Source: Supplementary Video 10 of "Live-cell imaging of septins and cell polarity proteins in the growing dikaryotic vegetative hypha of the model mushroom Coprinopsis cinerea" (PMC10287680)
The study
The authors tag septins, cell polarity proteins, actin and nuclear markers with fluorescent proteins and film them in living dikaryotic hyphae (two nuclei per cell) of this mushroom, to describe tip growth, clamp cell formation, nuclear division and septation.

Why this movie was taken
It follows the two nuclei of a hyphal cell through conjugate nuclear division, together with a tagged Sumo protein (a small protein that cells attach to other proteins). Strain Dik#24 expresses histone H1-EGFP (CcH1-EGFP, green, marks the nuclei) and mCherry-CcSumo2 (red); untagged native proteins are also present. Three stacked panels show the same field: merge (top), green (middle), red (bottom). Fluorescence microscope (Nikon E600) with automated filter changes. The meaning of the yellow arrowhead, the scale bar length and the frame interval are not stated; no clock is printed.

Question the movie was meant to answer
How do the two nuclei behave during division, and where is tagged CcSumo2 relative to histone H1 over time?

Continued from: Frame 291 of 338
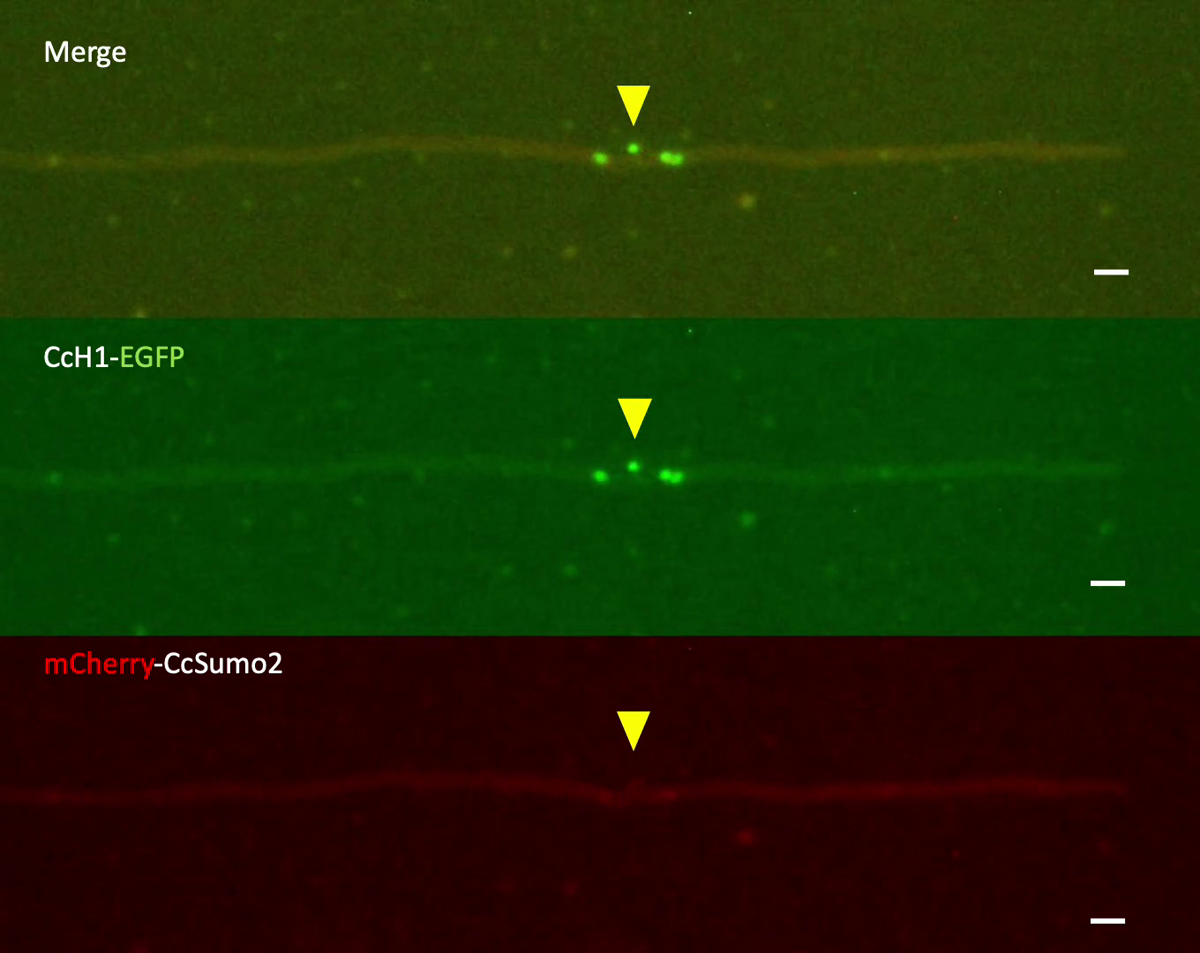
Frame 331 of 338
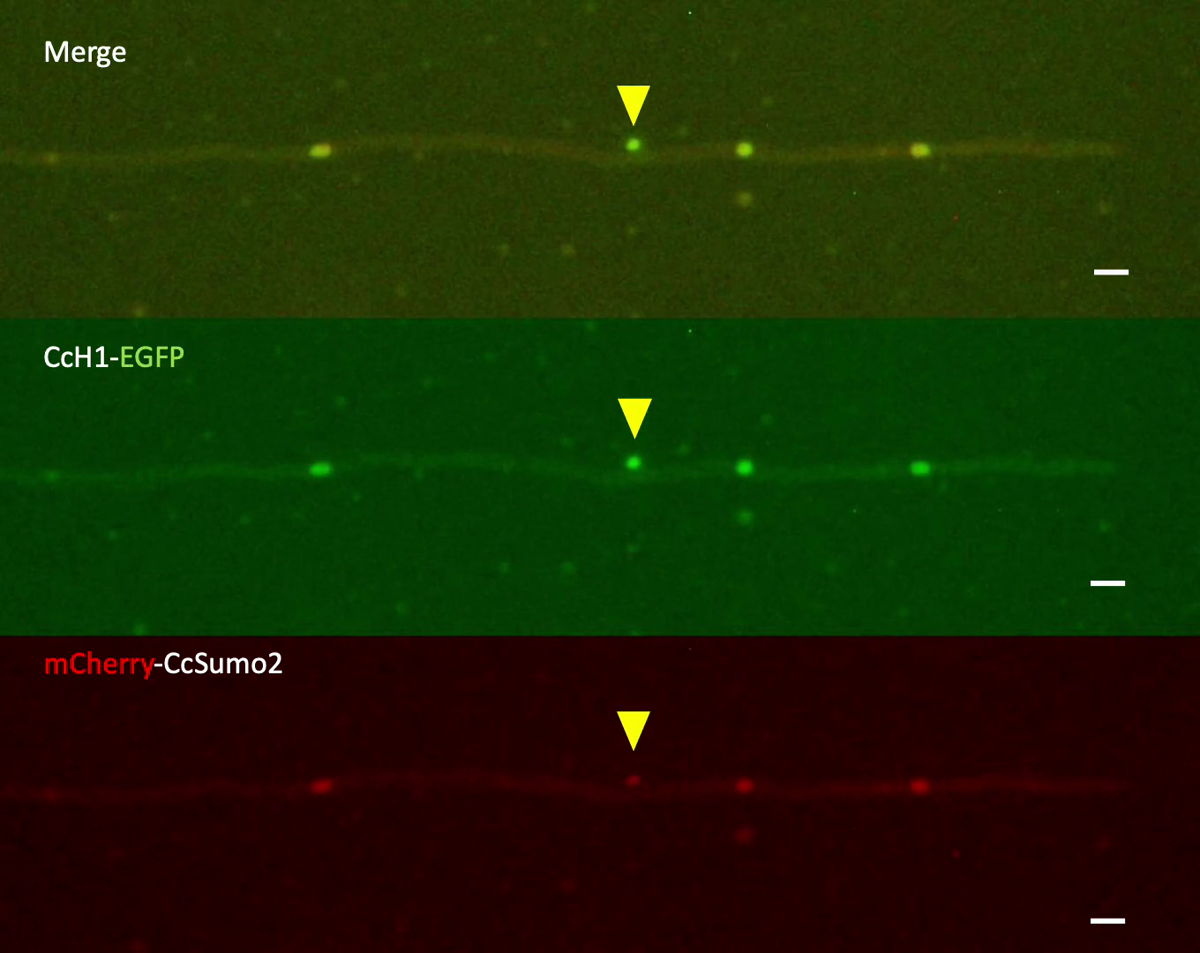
The four daughter nuclei have left mitosis and are rebuilding their CcSumo2 pools while three of them spread along the hypha. CcSumo2 is faint at the daughters at first, then grows into distinct spots on all four H1 masses as the cytoplasmic signal falls. This fits resealed envelopes and resumed import, perhaps with renewed SUMO attachment to nuclear proteins.

The rear daughter and the leading forward one move apart by similar totals, about 83 and 75 µm in twelve minutes, with peaks above 10 µm per minute early on. The other forward daughter advances only about 24 µm. This suggests that the two fast movers are sisters from the main-axis spindle and the slower one is the clamp nucleus's sister. The early symmetry ends: after a brief pause, the rear daughter sets off again and outpaces the leading one. Each nucleus is then probably moved separately, perhaps by microtubules and motors.

The edge nucleus stays beside the arrowhead, small and compact. Its CcSumo2 appears early but levels off while the other three keep gaining. This fits a limited supply in a small clamp whose exchange with the hypha is restricted, though slower decondensation is possible. Neither septa nor clamp fusion is visible.

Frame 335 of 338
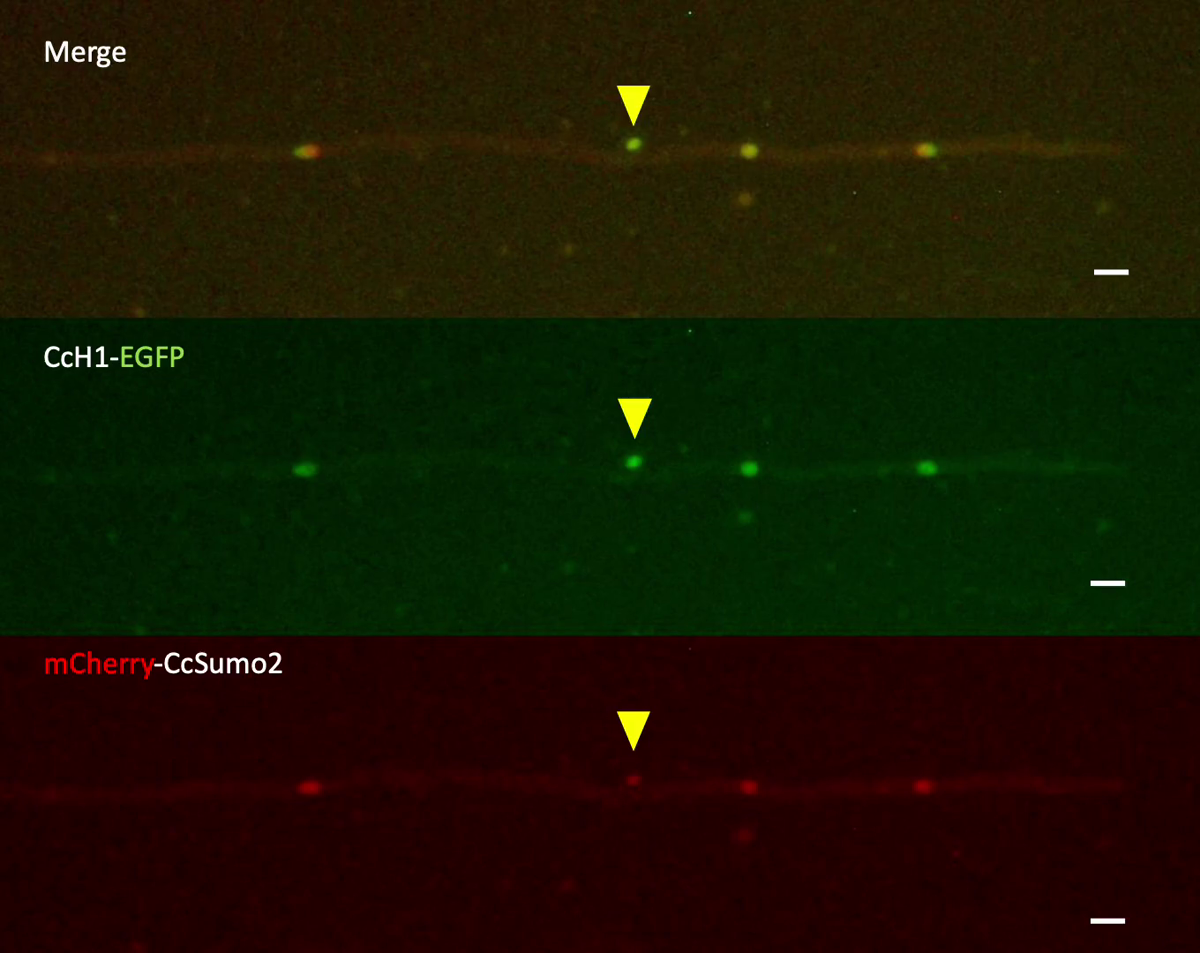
The daughter nuclei are still being spread along the hypha after mitosis, and unevenly, as in the last minutes of the previous interval. Against the fixed specks outside the hypha, the rear daughter retreats by roughly its own length, nearly 5 µm in this minute, about twice as far as the leading forward daughter advances. The other forward daughter edges ahead only slightly. The imbalance therefore persists, as expected if spindle elongation is over and each nucleus is now moved separately, probably by microtubules and motors.

H1 lies slightly ahead of CcSumo2 in both the rear and leading daughters, in opposite directions, while the slower daughters show little offset. Movement between the two filter exposures explains this best, rather than SUMO separating from chromatin.

All four daughters keep their rebuilt CcSumo2 pools. The edge nucleus stays compact beside the arrowhead, with CcSumo2 still weakest there, so it remains the likely clamp nucleus, and it has not visibly joined either cell. The H1 background dims in the medium too, an imaging change.

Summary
A dikaryotic hypha keeps two unfused nuclei in each cell by dividing them together and sorting their daughters around a clamp. The title card gives one image per minute, a 10 µm bar and an arrowhead at the clamp site, so frames 31–335 span about 90 minutes. At frame 31 the elongated nuclei lay about 40 µm apart, with CcSumo2 concentrated in both. The rear nucleus caught up by frame 112 (24 min), moving independently of its partner, probably on microtubules. The pair settled beside the clamp site by about 150 and its spacing fluctuated until at least 257. From about 247 the front nucleus grew a point toward the clamp site.

At 260–264 CcSumo2 left the rear nucleus and, about a minute later, the front one, probably through leaky envelopes. Compaction followed, and H1 stayed on chromatin. CcSumo2 filling the cytoplasm outlined a small bulge at the arrowhead, probably the clamp, holding the front chromatin. The axial nucleus split by 277 and the clamp nucleus by 281. One daughter of each went forward, one stayed behind and one stayed in the clamp. CcSumo2 began to return at 291 and marked all four by 331, while three spread along the hypha through 335. Septa and clamp fusion were not resolved.

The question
The movie answers the question clearly for broad localisation but only partly for mechanism and fate. The nuclei pair, pause, then condense and divide about a minute apart (frames 112, 150, 260–281), and their four daughters take the arrangement expected of conjugate division (281–335). CcSumo2 coincides with H1 before mitosis (31–257), is mostly cytoplasmic through condensation and anaphase (264–287), and returns to the daughters from 291. Small H1–CcSumo2 offsets in the moving daughters probably reflect movement between filter exposures.

The movie cannot separate free from attached SUMO, exclude weak chromosomal SUMO or identify mating types. It also ends before the clamp nucleus joins its cell: in the study's H1 movie with brightfield, that nucleus leaves the clamp about half an hour after anaphase, whereas this one ends about 15 minutes after. It is a single hypha.

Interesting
1. The rear nucleus loses CcSumo2 about a minute before its partner (260, 264), and its sisters also separate about a minute earlier (277, 281). Local control of mitotic entry could stagger two nuclei sharing cytoplasm. The order is fairly sure here, within the one-minute sampling, but its generality is unknown. Many divisions filmed faster, with a pore or envelope marker and an inert nuclear reporter, would test it and separate leakage from de-SUMOylation.

2. The probable clamp nucleus regains CcSumo2 early but levels off at about two thirds of the signal in the other daughters (314–335). Limited supply in a small clamp could cause this, or its smaller size or focus could dim the signal. Confidence is moderate for the difference and low for the cause. Septin labelling, photobleaching across the clamp neck and CcSumo2/H1 ratios from focal stacks would discriminate.

3. The fluorescent end of the hypha advances about 20 µm by frame 112, then under 4 µm through 335. Extension may stop as the nuclei settle, but confidence is low. Another hypha in this study burrowed into the agarose and its fluorescence ended at a fixed point while brightfield showed it extending, and the brightfield H1 movie shows a tip advancing through division. Brightfield tip tracking with labelled nuclei in many hyphae would test it.

